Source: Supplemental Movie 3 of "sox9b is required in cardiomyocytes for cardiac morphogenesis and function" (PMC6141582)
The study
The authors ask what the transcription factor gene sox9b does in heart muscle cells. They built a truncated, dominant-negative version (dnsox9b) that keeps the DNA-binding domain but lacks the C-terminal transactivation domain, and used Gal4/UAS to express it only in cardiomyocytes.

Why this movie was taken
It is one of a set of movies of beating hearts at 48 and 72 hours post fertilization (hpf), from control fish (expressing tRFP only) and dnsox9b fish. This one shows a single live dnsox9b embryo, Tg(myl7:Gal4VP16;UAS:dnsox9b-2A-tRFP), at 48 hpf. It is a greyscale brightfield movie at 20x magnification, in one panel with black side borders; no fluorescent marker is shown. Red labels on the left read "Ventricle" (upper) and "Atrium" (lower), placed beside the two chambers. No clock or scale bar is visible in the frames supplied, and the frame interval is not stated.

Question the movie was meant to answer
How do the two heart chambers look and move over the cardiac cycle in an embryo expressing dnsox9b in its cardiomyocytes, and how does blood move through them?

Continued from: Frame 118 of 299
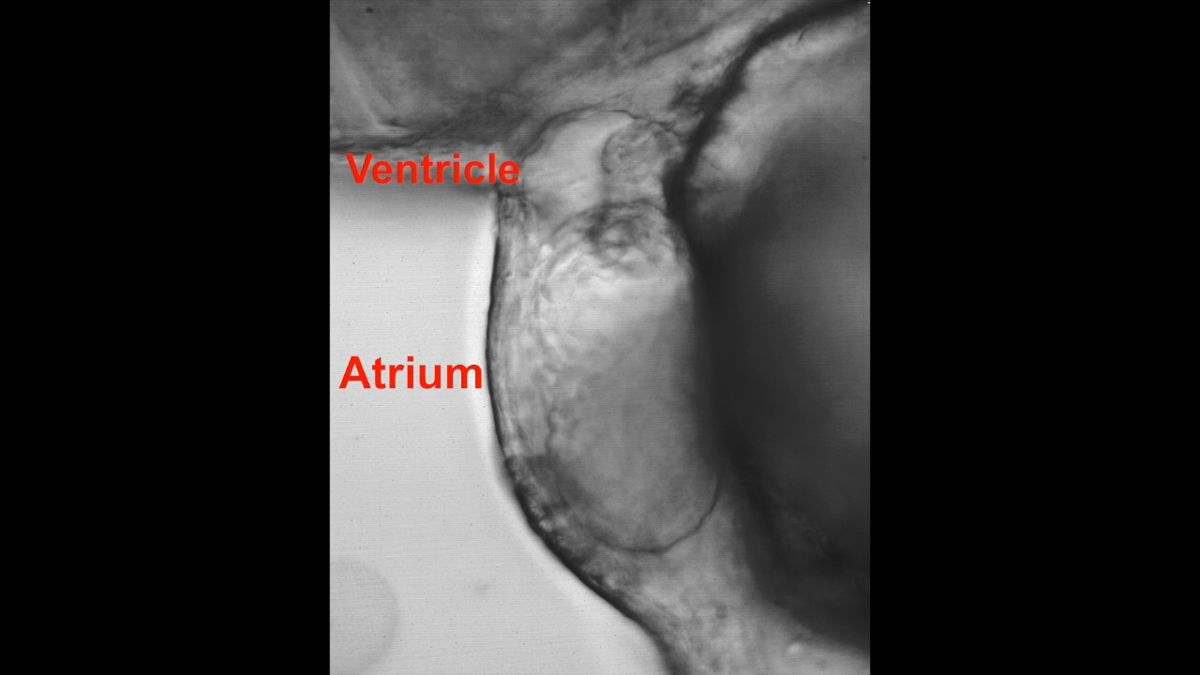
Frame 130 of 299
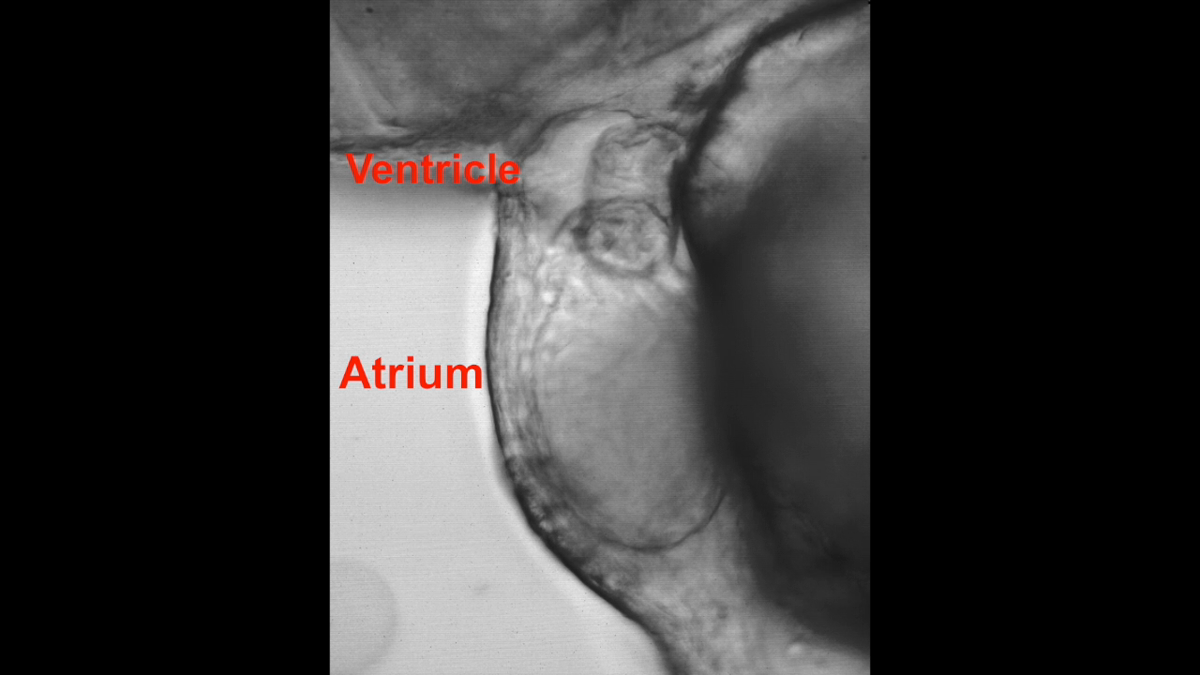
The atrial contraction reaches the canal, and the ventricle refills as it arrives. Folds in the tailward half of the side wall give way to folds nearer the canal. The atrioventricular end then closes quickly into a ring, holds nearly steady and pulls off the yolk, opening the wedge, while the tailward side wall smooths back toward the body wall. This again fits a wave of shortening from the venous pole.

The ventricle stays a small bulb until the ring forms, then broadens into a column joined to it. Atrial ejection probably helps stretch the relaxing ventricle, although relaxation alone could widen it. Unlike in the skipped beat, the ventricle was contracted when this atrial wave reached the canal, so the usual one-to-one alternation appears restored.

Dark bodies reappear inside the ring in nearly the same places as at the matching closure one cycle of three atrial beats earlier, so they are probably folds or cushions fixed to the wall. None visibly crosses. The clear space hardly shrinks during closure because the constriction is narrow and the atrium behind it has already reopened.

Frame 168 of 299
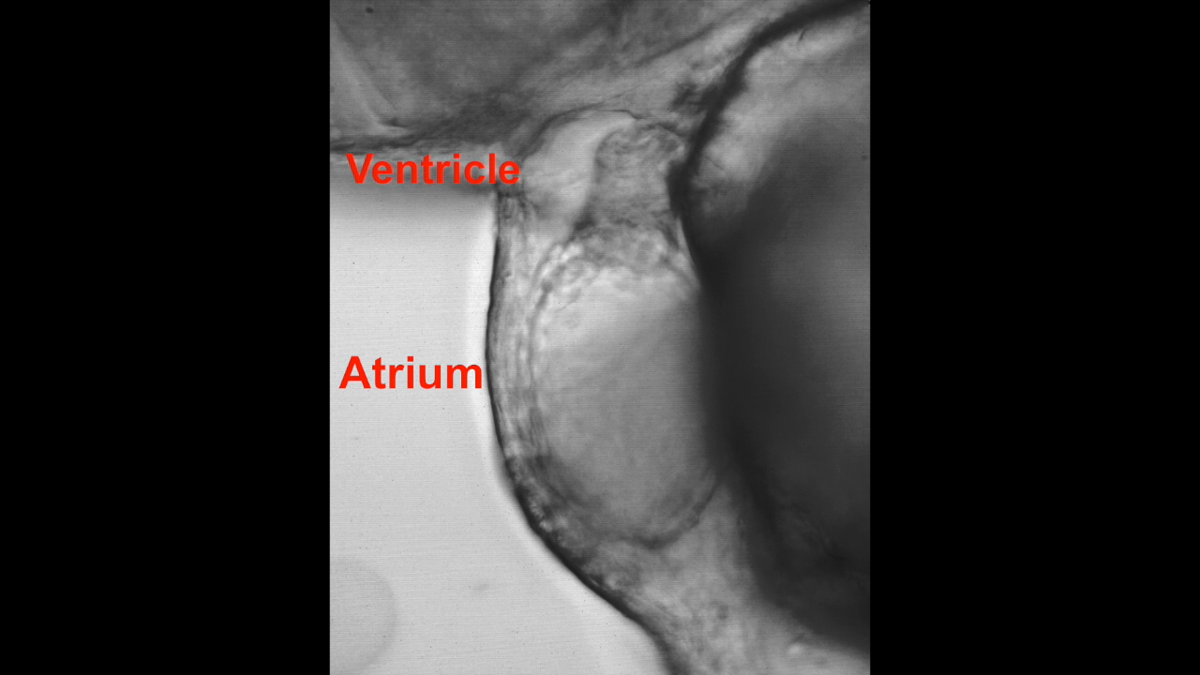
The heart completes another one-to-one beat and ends with the ventricle refilling. As the atrial outlet relaxes from a ring into an arc, the ventricle narrows to a small bulb and stays small while folds in the atrial side wall move from its tailward half toward the canal. The outlet then closes into a ring and pulls off the yolk. This second beat after the pause comes later relative to its atrial wave: mid-systole lags the venous start by about 36 frames, against 32 to 33 in the first. A delay that grows from beat to beat suggests tiring atrioventricular conduction, as in Wenckebach block, although the motion reports contraction rather than the electrical impulse. The ring accordingly closes before the ventricle has finished narrowing.

The ventricle then widens and the ring's headward rim gives way, its contents becoming continuous with the ventricular column. The column is grainier than at the last closure, but it looked the same at the closure that ended the first pair of beats. Contracted, folded wall is therefore more likely than entering blood, and no single cell can be followed.

The tailward boundary starts to kink while the ventricle is widening, so ventricular pull is unlikely; the next atrial contraction is starting, on time.

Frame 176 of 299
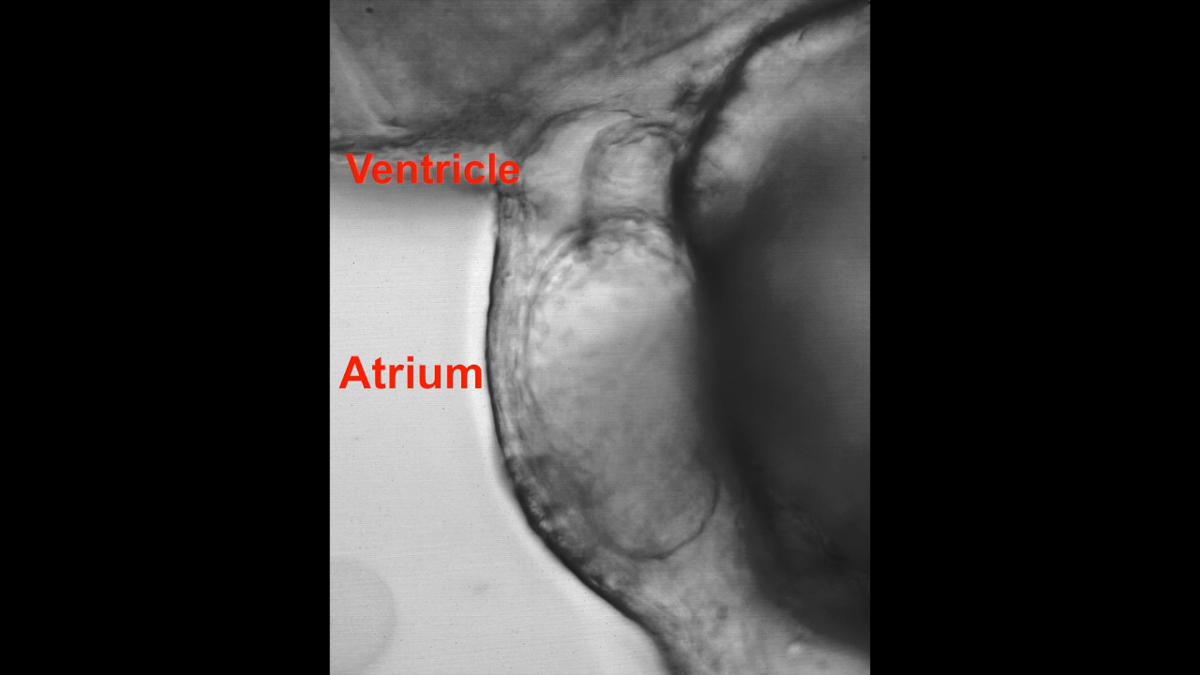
The atrial outlet relaxes while the ventricle fills out toward its broadest, the phase between atrial and ventricular systole. The mottled tissue behind the canal flattens headward over several frames into a thin arc, its slack folds probably being stretched out. The ventricle's base rises slightly and its head end rises more, while its side moves outward, so the chamber lengthens and widens as it relaxes; this is not yet the narrowing of systole.

The ventricular interior clears without the chamber emptying. Graininess therefore did not mark blood entering: folded wall unfolding or passing through focus fits better, although cells leaving focus remain possible.

Small round bodies stand out in the clear space below the arc and along the side wall. They lie in nearly the same places as at this phase of earlier beats, so they are probably cells of the atrial wall seen face-on rather than drifting blood cells.

The tailward boundary changes from a kink to a smooth curve extending tailward and away from the yolk. This matches the venous-end contraction that began earlier beats, and it comes on time; a widening ventricle cannot be pulling it.

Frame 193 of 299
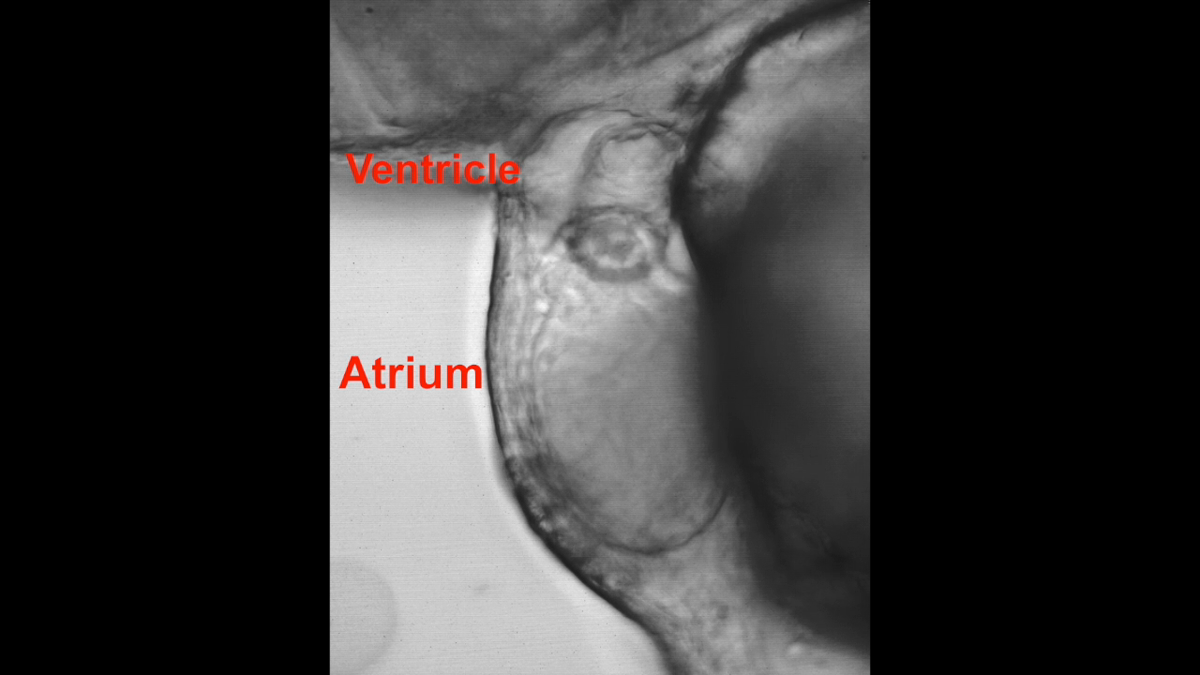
The atrium contracts again, from its venous end toward the canal, while the ventricle stays broad. The side wall folds inward in its tailward half, the folds move headward, and the outlet then closes quickly into a ring, tightens and pulls off the yolk. Behind this wave the side wall smooths and the tailward boundary broadens back toward the yolk.

The ventricle has not narrowed since before the previous atrial closure, so this is a second skipped ventricular beat. The atrial waves leave the venous end at an even spacing of 31 to 32 frames, including the unanswered one, so the pacemaker is steady and an early atrial impulse is not the cause. The failure instead follows a beat in which the atrioventricular delay had lengthened. An impulse arriving at its usual time could then meet a canal or ventricle that is still refractory. One embryo cannot link that to dnsox9b.

Dark bodies reappear within the ring as it tightens, arranged almost as at the closure that ended the first pause, so they are probably bunched wall or cushion tissue. None visibly enters the ventricle. The clear space stays large behind the constriction, as before.

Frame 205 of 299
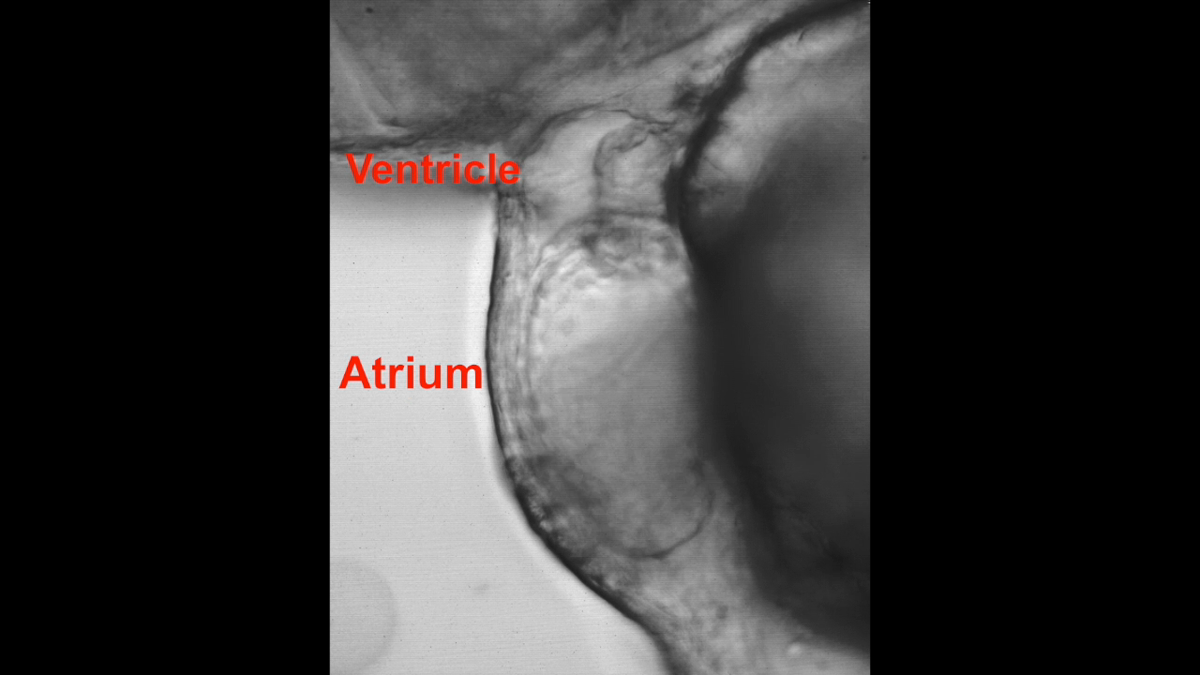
The ventricle enters systole again as the atrial outlet relaxes, so this atrial beat has conducted after the second skip. The ventricle's outer side moves steadily inward and its wall sharpens, though it is not yet a small bulb. Mid-systole comes about 32 frames after the atrial wave began at the venous end, back to the short delay seen after the first pause, so the rest again seems to restore conduction. The ring's tailward rim loosens first, then its headward rim opens into an arc joined to the side wall, rising as the wedge beside the yolk closes.

Mottled material stays thick beneath the arc, in the same arrangement as in the earlier recovery beat, whereas it thinned during both skips. It moves headward with the narrowing ventricle. Folded wall or cushion drawn toward the canal by ventricular shortening explains this better than blood pushed back into the atrium, which should move tailward and look different each time. No cell visibly crosses.

Late on, the tailward boundary kinks and rounds off the yolk, the next venous-end contraction at its usual interval.

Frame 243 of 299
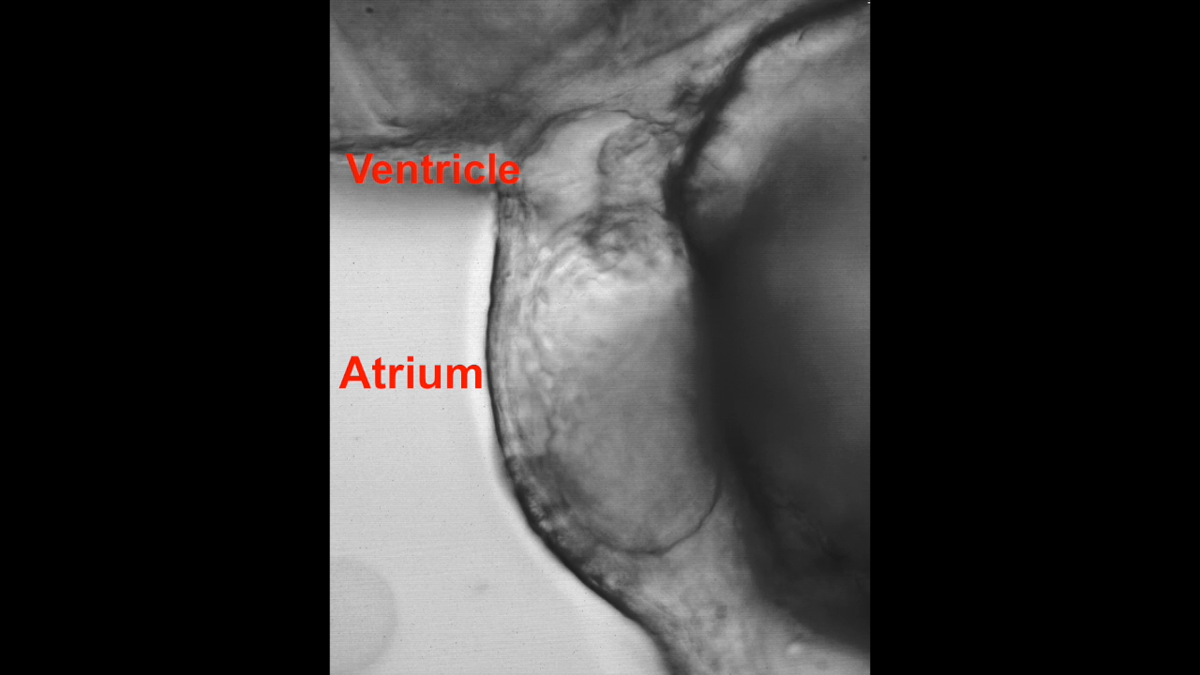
The heart completes a one-to-one beat and begins another. The ventricle shrinks to a small bulb while folds gather in the atrial side wall. The outlet then closes quickly into a ring and pulls off the yolk as the ventricle broadens. The ring next flattens, and the ventricle narrows again toward a bulb while the tailward boundary rounds and the side wall refolds. Two conducted beats between failures, seen once before, suggest a repeating dropped beat, such as 3:2 block; whether the next beat fails would test this.

The second of these beats is again the slower one: its mid-systole lags the venous start by about 35 to 36 frames, against 32 for the first, while the atrial waves stay evenly spaced. A delay that lengthens and then ends in a dropped beat is the Wenckebach pattern, so I expect the next atrial impulse to fail.

Mottled material thins as the outlet flattens, then thickens and shifts headward as the ventricle narrows. It repeats the pattern of the matching beat one cycle earlier almost exactly. Cushion or folded wall carried by the ventricle is therefore likelier than blood pushed back through an immature canal. No cell visibly crosses.

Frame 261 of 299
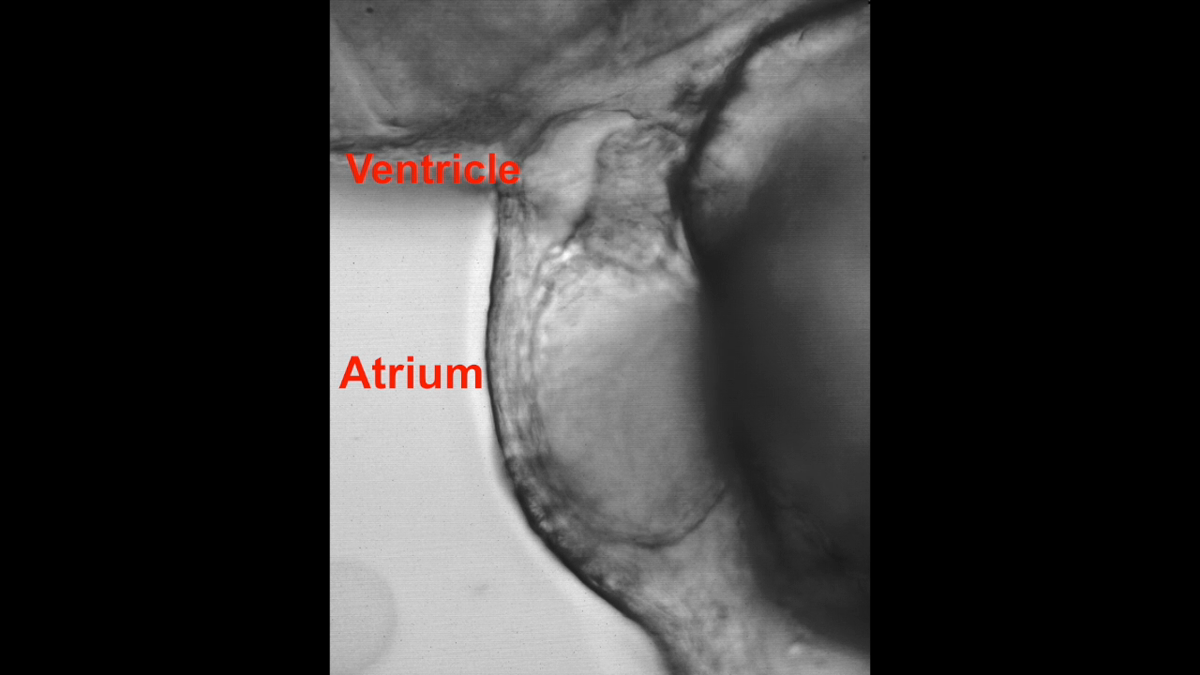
The atrial contraction reaches the canal and the ventricle refills. Folds in the side wall smooth out as the atrial outlet snaps into a sharp ring, then the ring pulls off the yolk while the wall behind it settles into a smooth curve. The ventricle stays a small bulb until the ring has closed, then broadens into a column, fastest late on. This again fits a venous-to-canal wave with passive ventricular stretching.

Because this ventricular beat ran late, the ring closes just before the ventricle is smallest, whereas after the first beat of the pair the ventricle was already widening. The same overlap preceded both earlier skips. The next impulse may therefore reach a canal or ventricle that has not yet recovered, which would explain why it fails.

The ring's headward rim then dissolves while its tailward rim persists, so ring and ventricle form one grainy funnel, as at the two closures that were followed by skips. That is probably the canal relaxing alongside a late ventricle, although tilt or focus could contribute. The failure itself is not yet visible: a ventricle that stays broad would support it, prompt narrowing would not. No single cell can be followed across.

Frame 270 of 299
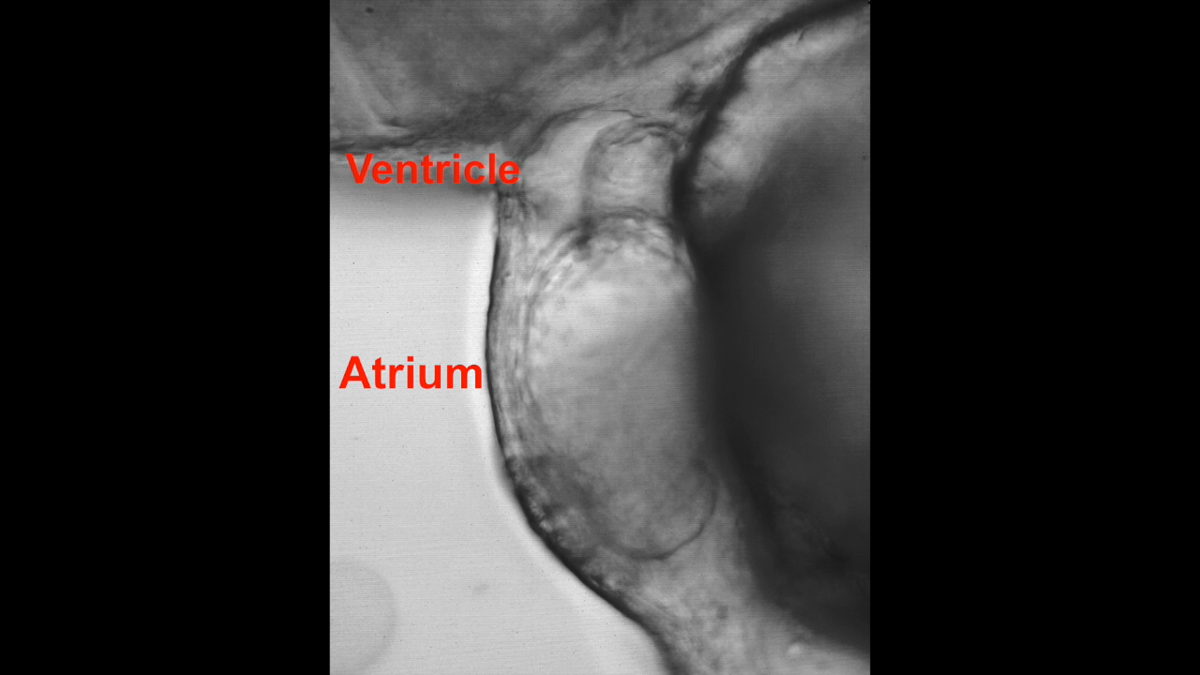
The atrial outlet relaxes without a ventricular beat following it, so the outcome predicted by a 3:2 pattern is appearing. The ring flattens headward into a thin arc, mostly early and then more slowly, while the ventricle stays broad and its outer side moves outward. After conducted beats the ventricle was already narrowing by this stage. This is the third such pause, about as far from the second as the second was from the first, so regular failure of conduction at the canal, or a ventricle that is still refractory, is more likely than chance. The next atrial closure must arrive before a delayed contraction can be excluded.

Mottled material thins beneath the arc as the ventricle clears and its base rises. Thinning without ventricular systole repeats the earlier pauses. Folds that stretch out when the outlet relaxes, and are bunched again only when the ventricle shortens, would explain it without backflow. No cell visibly crosses.

The tailward boundary rounds away from the yolk, the next venous-end contraction on schedule; a broad ventricle is unlikely to be pulling it.

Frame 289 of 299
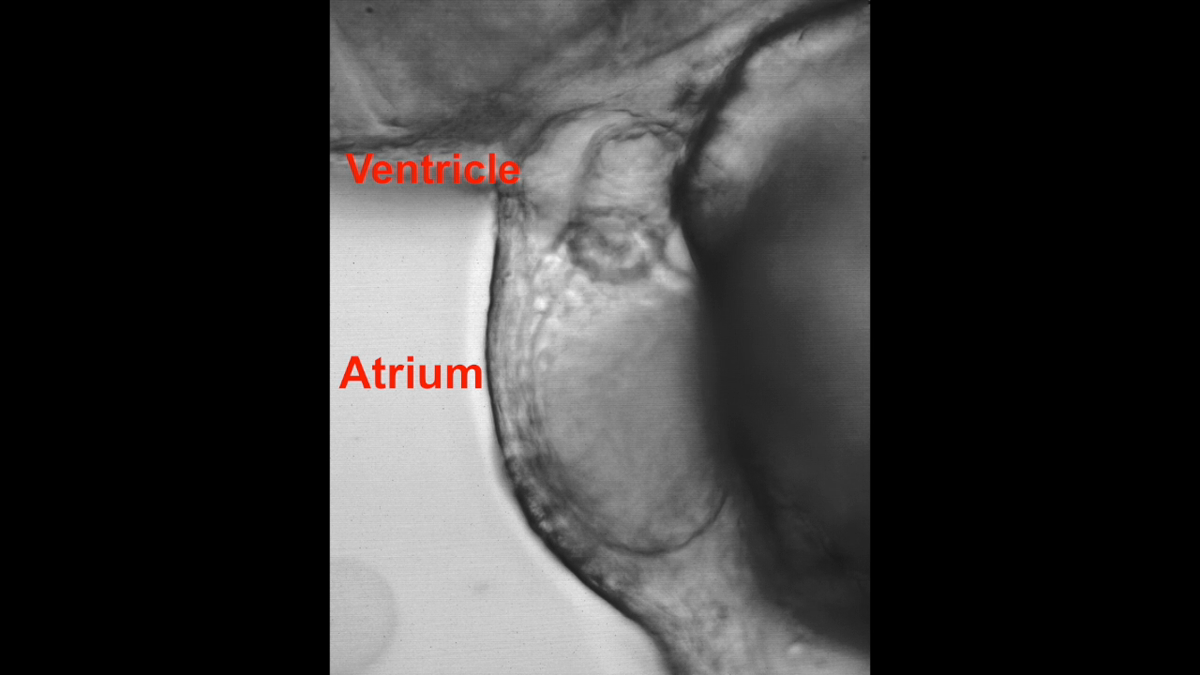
The third ventricular pause is now complete: the atrium contracts again, from its venous end to the canal, while the ventricle stays broad. The side wall folds in its tailward half, the folds move headward, and the outlet snaps into a ring that tightens and pulls off the yolk. No ventricular narrowing occurred between this closure and the last, so the heart behaves as predicted for 3:2 conduction, with two ventricular beats per three atrial ones. The atrial waves keep leaving the venous end every 31 to 32 frames through conducted and dropped beats alike, so the pacemaker does not react to the pause and the fault lies beyond the atrium. Whether dnsox9b causes the block needs comparison across many embryos.

The ring shows a dark outer wall around a paler band and folded core, possibly myocardium, matrix and endocardium. The core repeats the pattern of earlier closures, which argues against trapped cells. Round bodies stay strung along the side wall rather than streaming, so they are probably wall cells. The clear space stays large because only the atrial outlet is contracted at this moment. No cell visibly crosses.

